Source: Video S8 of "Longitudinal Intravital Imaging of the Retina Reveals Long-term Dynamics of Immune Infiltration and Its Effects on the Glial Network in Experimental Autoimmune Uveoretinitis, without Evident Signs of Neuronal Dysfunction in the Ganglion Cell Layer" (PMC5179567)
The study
The authors built a two-photon setup to image the retina of living, anaesthetised mice repeatedly over weeks. They use it to follow immune cells, glia and neuronal calcium in experimental autoimmune uveoretinitis (EAU), induced by immunising mice with IRBP peptide 1–20.

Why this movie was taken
It is one of a series from the same CX3CR1+/− EGFP mouse at different days after immunisation; this one is day 21 (called peak of disease). Green: EGFP in CX3CR1+ cells (microglia and macrophages). Red: blood vessels, labelled with injected rhodamine dye. The main vessels meet at the optic nerve head. Single panel; each frame is a 3D image of about 1,400 × 1,400 × 300 µm, taken every minute; printed clock 0 to 19 min. Scale bar 300 µm. Small coloured dots and thin lines are overlays, probably cell-tracking marks; the caption does not explain them.

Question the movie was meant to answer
What do the CX3CR1+ cells look like at this stage, do they move over 20 min, and if so where and in what direction relative to the vessels and optic nerve head; and how does the vessel label appear over that time?

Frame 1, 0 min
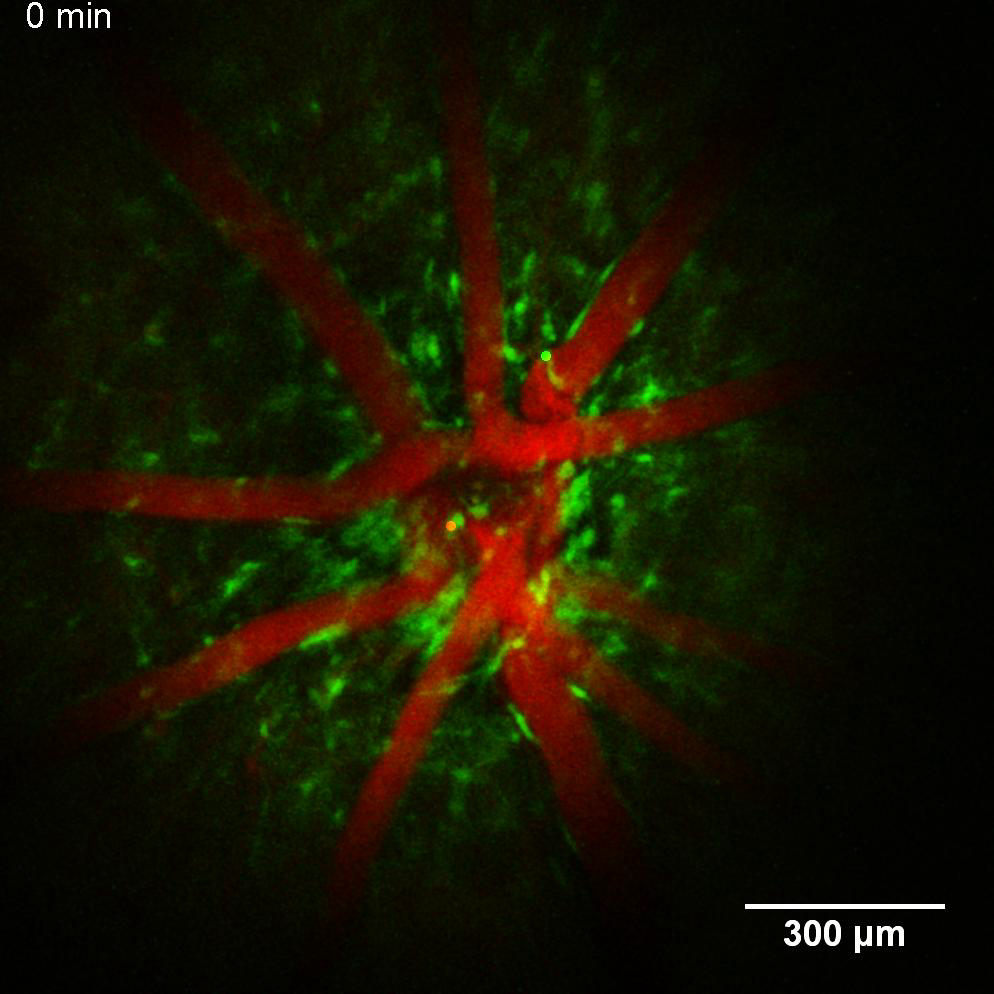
The mouse retina is patrolled by resident microglia, which normally tile the tissue with evenly spaced, finely branched arbors, while perivascular macrophages sit along the vessels. Both express the fractalkine receptor CX3CR1 and so carry EGFP, as do many circulating monocytes, meaning EGFP alone cannot separate residents from recruits. Arteries and veins radiate from the optic nerve head, and a tight blood-retina barrier normally keeps plasma and leukocytes inside them. In EAU, T cells primed against IRBP, a photoreceptor-matrix protein, are known to breach this barrier and recruit myeloid cells. Imaging each minute will test whether these cells migrate, and whether they follow the vessels or the disc.

At day 21 the tissue looks inflamed. EGFP+ cells crowd around the optic nerve head, merging into dense patches between the vessel roots, and many are compact or elongated, some lying flush along vessel walls. That fits activated microglia plus infiltrating macrophages gathered perivascularly, though fine processes may simply be unresolved at this scale, and dimmer outer cells may partly reflect weaker signal there. Rhodamine fills the large vessels with mostly clear edges, so no gross leak is evident; faint haze beside the disc could be leakage or out-of-focus vessel. Movement cannot yet be judged.

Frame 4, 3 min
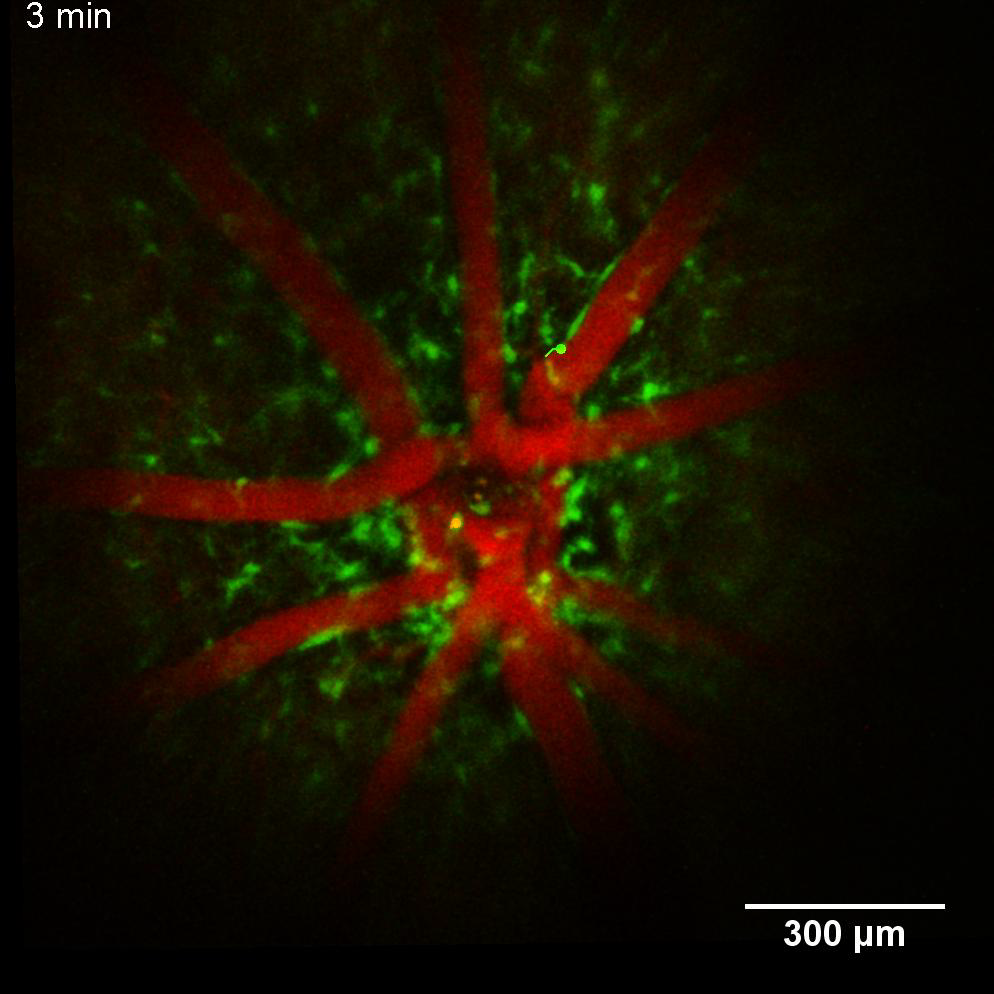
Most EGFP+ cells hold their positions over these three minutes, as expected of resident microglia or settled macrophages. Groups beside the disc and cells flush with the vessel walls keep their places relative to the vessel roots. One possible exception is the marked cell near the root of a vessel leaving the disc. If the overlay is its track, it shifted about 25 µm toward the vessel wall, roughly 8 µm/min. That would be fast for a microglial cell body and more typical of a crawling infiltrating leukocyte, but the mark hides the cell. The second mark, inside the disc, shifts too little to separate from residual eye movement.

The dense patches now resolve into individual cells with short, thick processes, so my earlier "compact or elongated" reading was partly motion blur or focus. Fading of cells below the disc is probably also focus, since nearby vessels dim too. Rhodamine shows no spreading leak.

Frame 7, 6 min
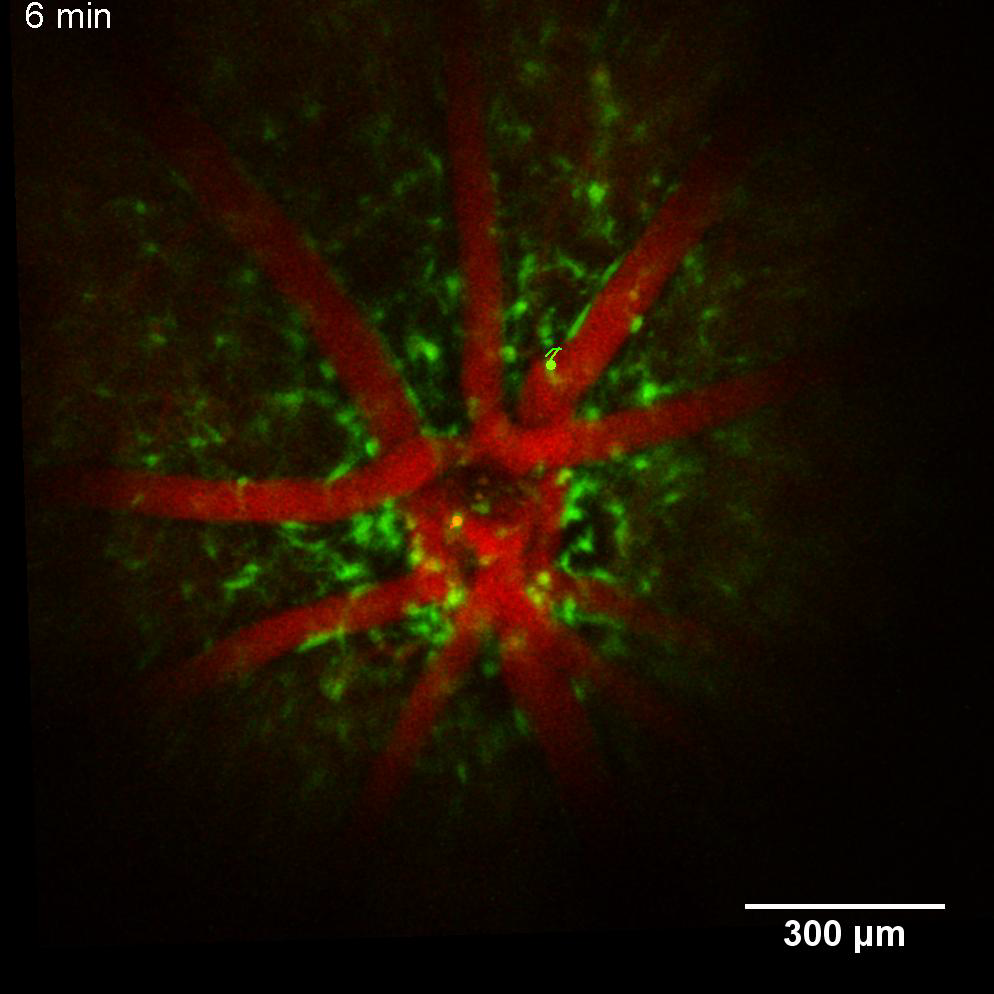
The tracked EGFP+ cell at the vessel root seems to be crawling and turning rather than migrating steadily. Its mark barely moves for a minute, then jumps about 20 µm and slows, having turned back along the vessel toward the disc. Neighbouring cells and vessels hold their places, so eye movement does not explain it. If the mark is accurate, the cell has covered roughly 60 µm in six minutes but ended only about 15 µm from the start of its track. The approach to the wall I described was therefore not sustained. Stop-and-go crawling fits a monocyte or macrophage searching along the vessel; patrolling monocytes elsewhere crawl at about 9–36 µm/min and often loop or turn back [PMC5742122]. Whether it lies inside the lumen or outside the wall cannot be told.

The rest of the population stays settled, including the disc mark. A hooked cell beside the disc appears to open into a more angular shape, possibly as it remodels its processes, though focus could contribute. Rhodamine still outlines the vessels, but the tissue between them is slowly brightening, from about a fifth to a third of vessel brightness since 1 min. EGFP there does not rise with it, so dye may be starting to leave the blood.

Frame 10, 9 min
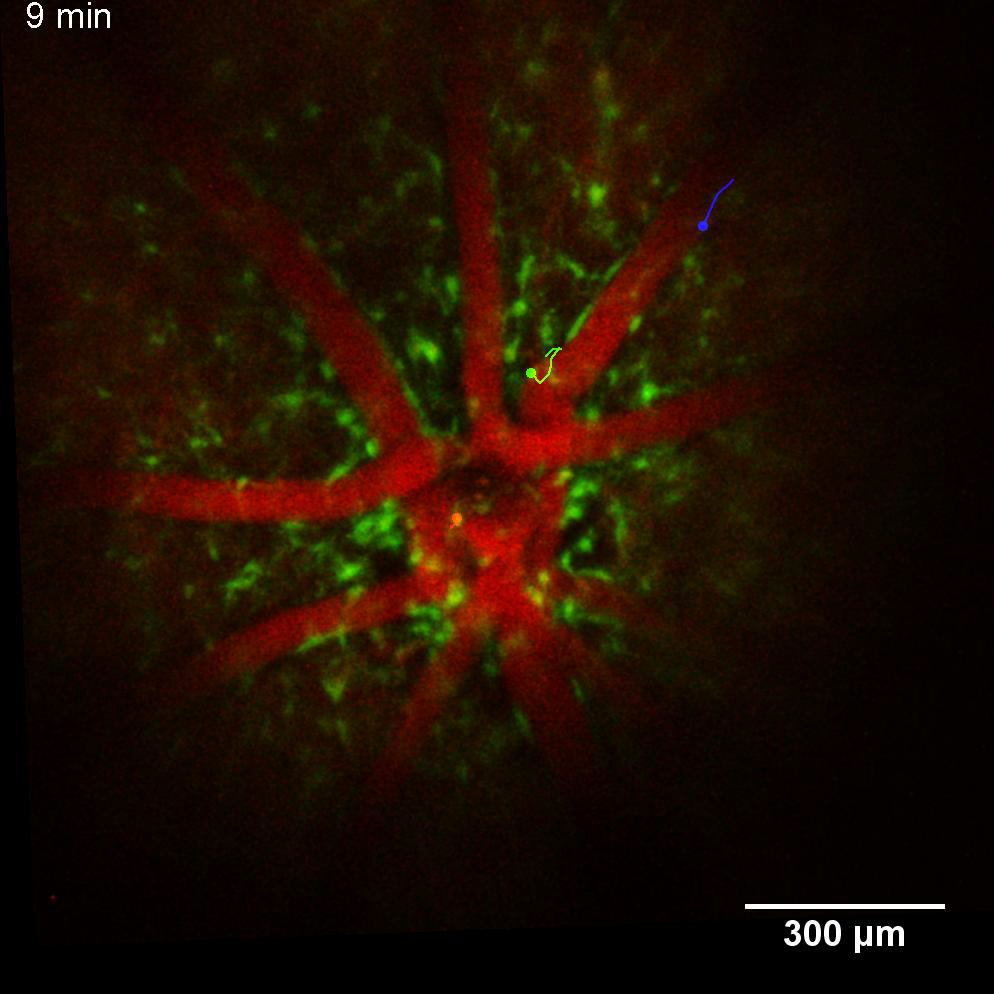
A second EGFP+ cell appears to be moving along the vessel wall, so motility is confined to a sparse subset near vessels while the population stays put. A new track begins at 7 min on the outer flank of the vessel the first cell follows. It runs about 80 µm toward the optic nerve head in two minutes, roughly 33 then 50 µm/min. That is too fast for a microglial cell body and brisk even for crawling monocytes, but far slower than free blood flow. An infiltrating leukocyte crawling on or beside the wall is plausible. Only faint EGFP travels under the mark, so a tracking mismatch remains possible.

The first cell keeps moving more steadily, about 50 µm in three minutes: it heads discward, then veers to the vessel edge facing the neighbouring vessel. This suggests searching rather than following the vessel, though projection cannot show whether it lies outside the wall.

The disc mark and untracked cells hold position. Rhodamine between the vessels has roughly doubled since 1 min while the vessels and EGFP+ cells keep their brightness. That is diffuse, with no focal source, and fits plasma dye seeping into or beneath the retina better than a focus change.

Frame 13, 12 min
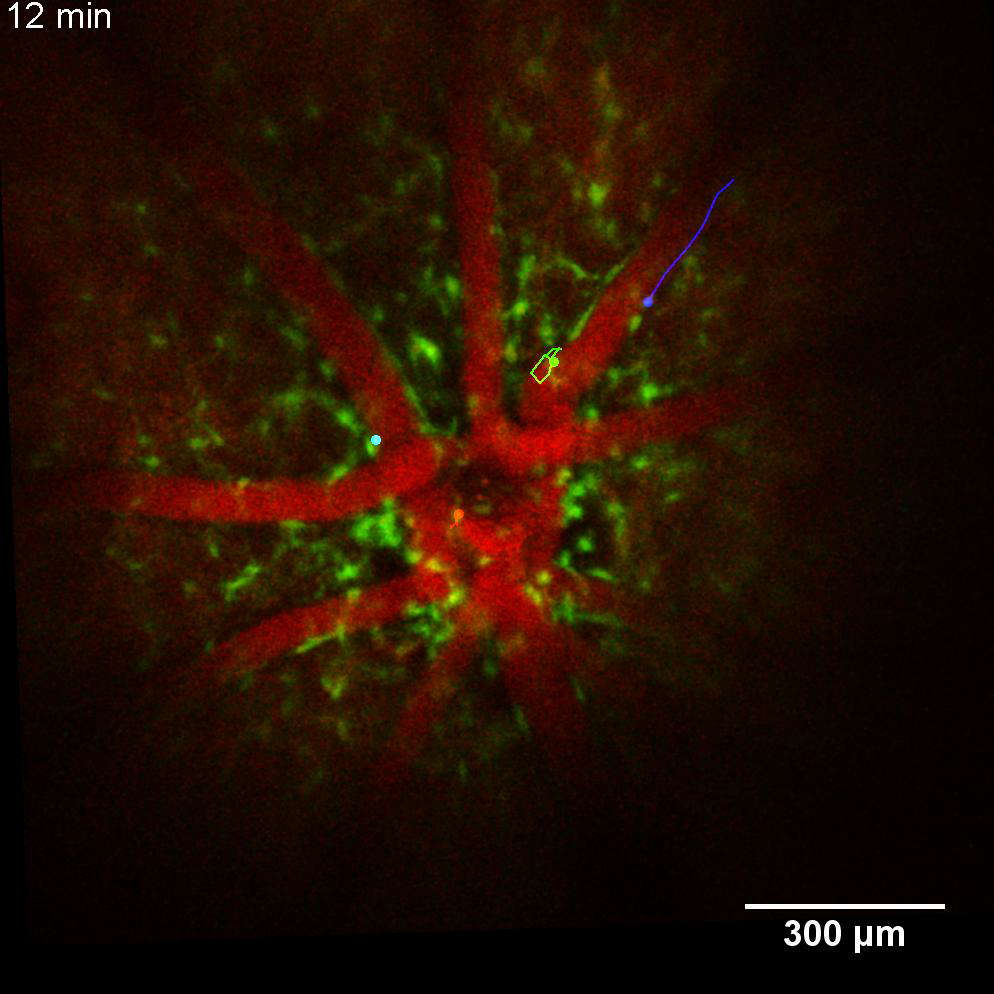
The two motile CX3CR1+ cells now behave differently: one travels along its vessel while the other circles locally. The second cell has continued toward the optic nerve head for about 140 µm in three minutes, at roughly 35 to 55 µm/min, staying near the vessel's outer edge. It is now visible in its own right: an EGFP+ body elongated along its path lies under the mark at 11 and 12 min, where there was none a minute before. This removes the tracking mismatch I raised. The vessel wall probably guides it, and the speed and shape suggest a crawling leukocyte. Retinal veins drain toward the disc, so flow could assist a cell inside a vein, but neither vessel type nor side of the wall is clear.

The first cell has turned back and closed a loop at about 17 µm/min, ending within some 15 µm of its start, which supports local searching.

A new mark sits on an EGFP+ cell in the fork between two vessels, too recent to show movement. The marked disc cell creeps only about 5 µm, and untracked cells stay put. Rhodamine outside the vessels keeps climbing, to nearly half of vessel brightness, without a focal source.

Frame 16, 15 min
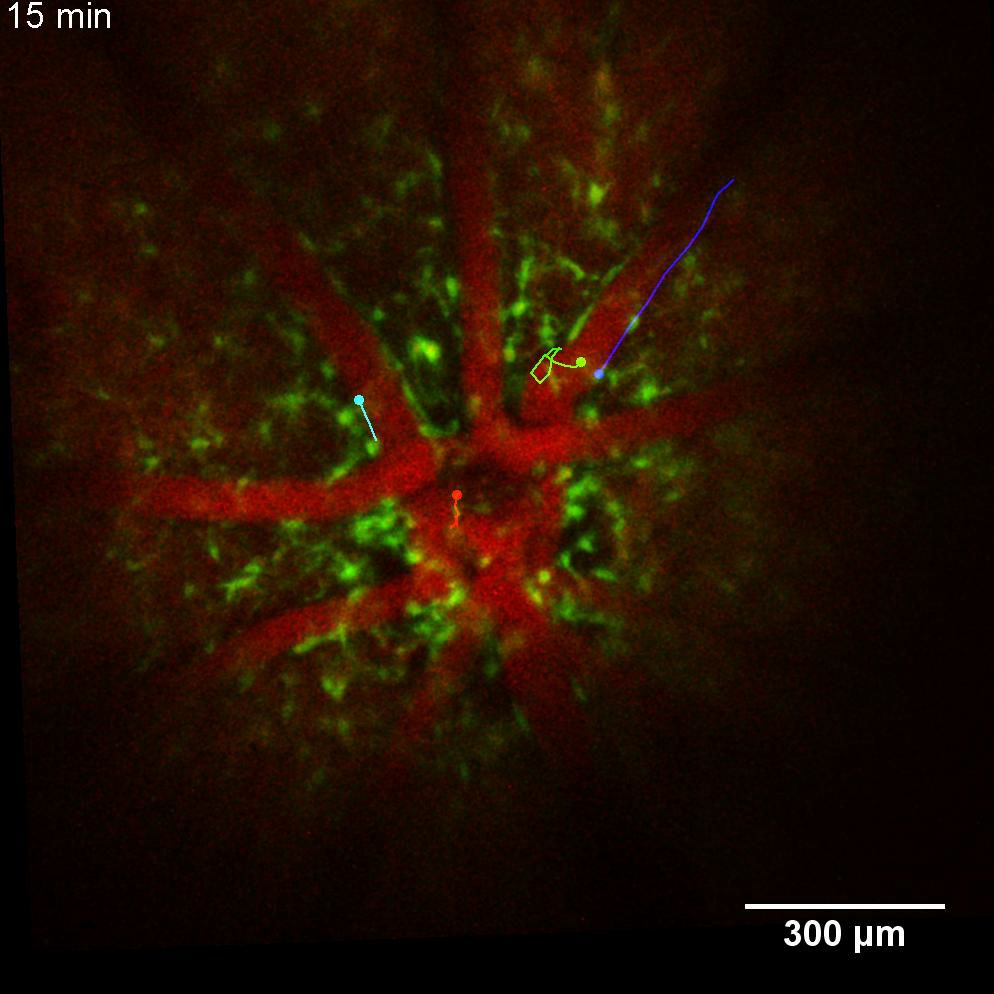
All four tracked cells are now moving, but in different directions, so the disc does not seem to draw them all. The second cell continues toward it for about 130 µm, slowing from roughly 50 to 36 µm/min, and its elongated EGFP+ body passes a settled cell on the vessel's flank. The first leaves its loop and crosses about 40 µm over the vessel toward the opposite flank, slowing as it goes. Crawling on the wall, inside or outside, would explain this better than passive carriage by blood, though projection leaves the side unresolved.

The newly marked cell runs outward along its vessel flank at about 22 µm/min, but no moving body can be told from the mark, and the bright cell at its starting point stays; that settled cell was therefore probably not the one tracked. The disc mark shifts about 28 µm toward the disc centre. The EGFP+ body moves less, under 10 µm, but stretches that way, as expected of a cell extending a leading end. These fit patrolling or infiltrating leukocytes among a settled population.

Distal vessels now look darker than the tissue between them, mainly because rhodamine outside keeps rising, to over half of nearer vessel brightness. EGFP+ cells there stay as sharp, so focus alone is unlikely; leakage, with vessels shading deeper dye, would fit.

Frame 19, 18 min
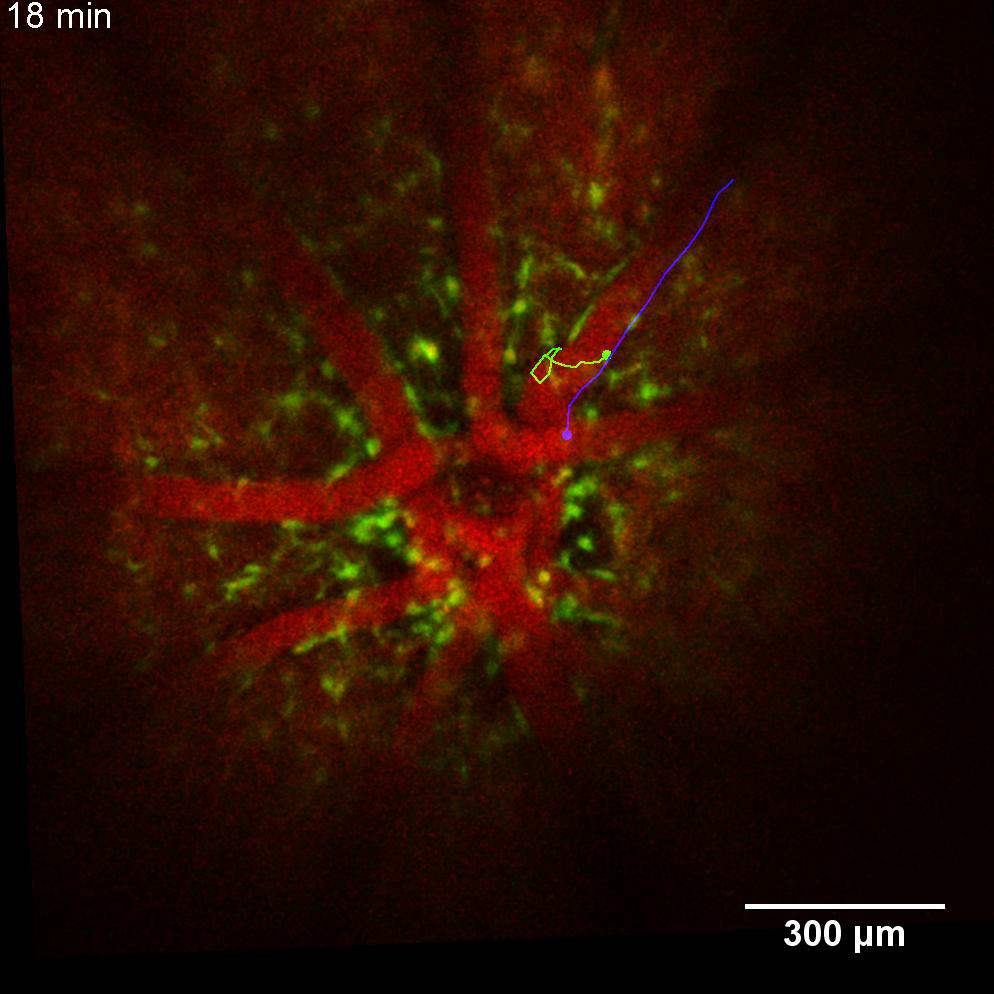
The second tracked CX3CR1+ cell reaches the vessel roots at the disc margin. It leaves its vessel's outer edge, crosses obliquely over the vessel, then turns more directly discward, covering about 110 µm at roughly 30 to 45 µm/min. A sustained run of some 460 µm since 7 min is guided migration, probably by the vessel wall or flow along it. Its EGFP dims in the last minute as it passes over the vessel roots, perhaps because it moves deeper. A disc-derived chemokine cue is possible but untested.

The first cell now finishes crossing the same vessel to its far flank, at a steadier 13 to 17 µm/min, so its slowing did not become arrest. The cell heading outward pauses for a minute, advances about 20 µm, then loses its mark. The disc cell lost its mark after 15 min but is still visible: its stretched EGFP+ body shortens and ends about 25 µm nearer the disc centre, as a cell does when it pulls up its rear. Slow mobilisation of this cell is therefore real.

The settled EGFP+ population keeps its places. Rhodamine over the outer retina has risen about threefold since 1 min, while the larger vessels and most EGFP+ cells above the disc stay similarly bright. Diffuse leakage fits this better than focus, though rescaled display could exaggerate it.

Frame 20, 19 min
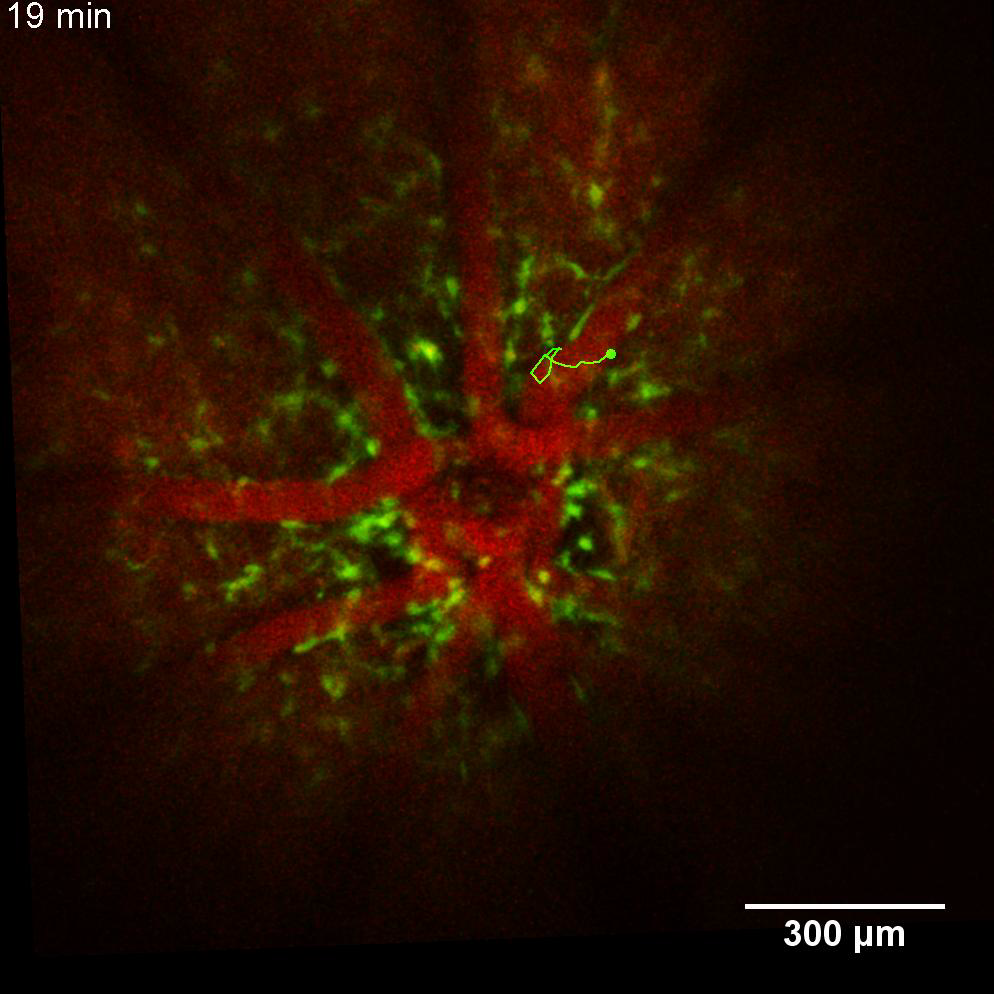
The first tracked CX3CR1+ cell slows to under 10 µm/min at the far flank of its vessel, ending about 100 µm from its start after much looping, as expected of local searching. The second cell's mark disappears at the disc margin, but new EGFP signal appears about 40 µm farther along the same line, against a cell already inside the margin. That is one more step at its earlier speed, so it probably continued into the disc; one frame cannot prove it is the same cell. The cell exposed on the vessel's outer flank has been there since 0 min, so it is a settled perivascular cell the traveller passed. The disc cell stays at its new position.

The clustered population around the disc has kept its places throughout, leaving motility to a few cells at vessels or within the disc, with no shared direction. Rhodamine dips by about a tenth everywhere, in vessels and tissue alike, so the haze has not receded relative to the blood: it stays near two-thirds of vessel brightness, against a fifth at 1 min. Leakage remains plausible, but falling plasma dye with a rescaled display could contribute.

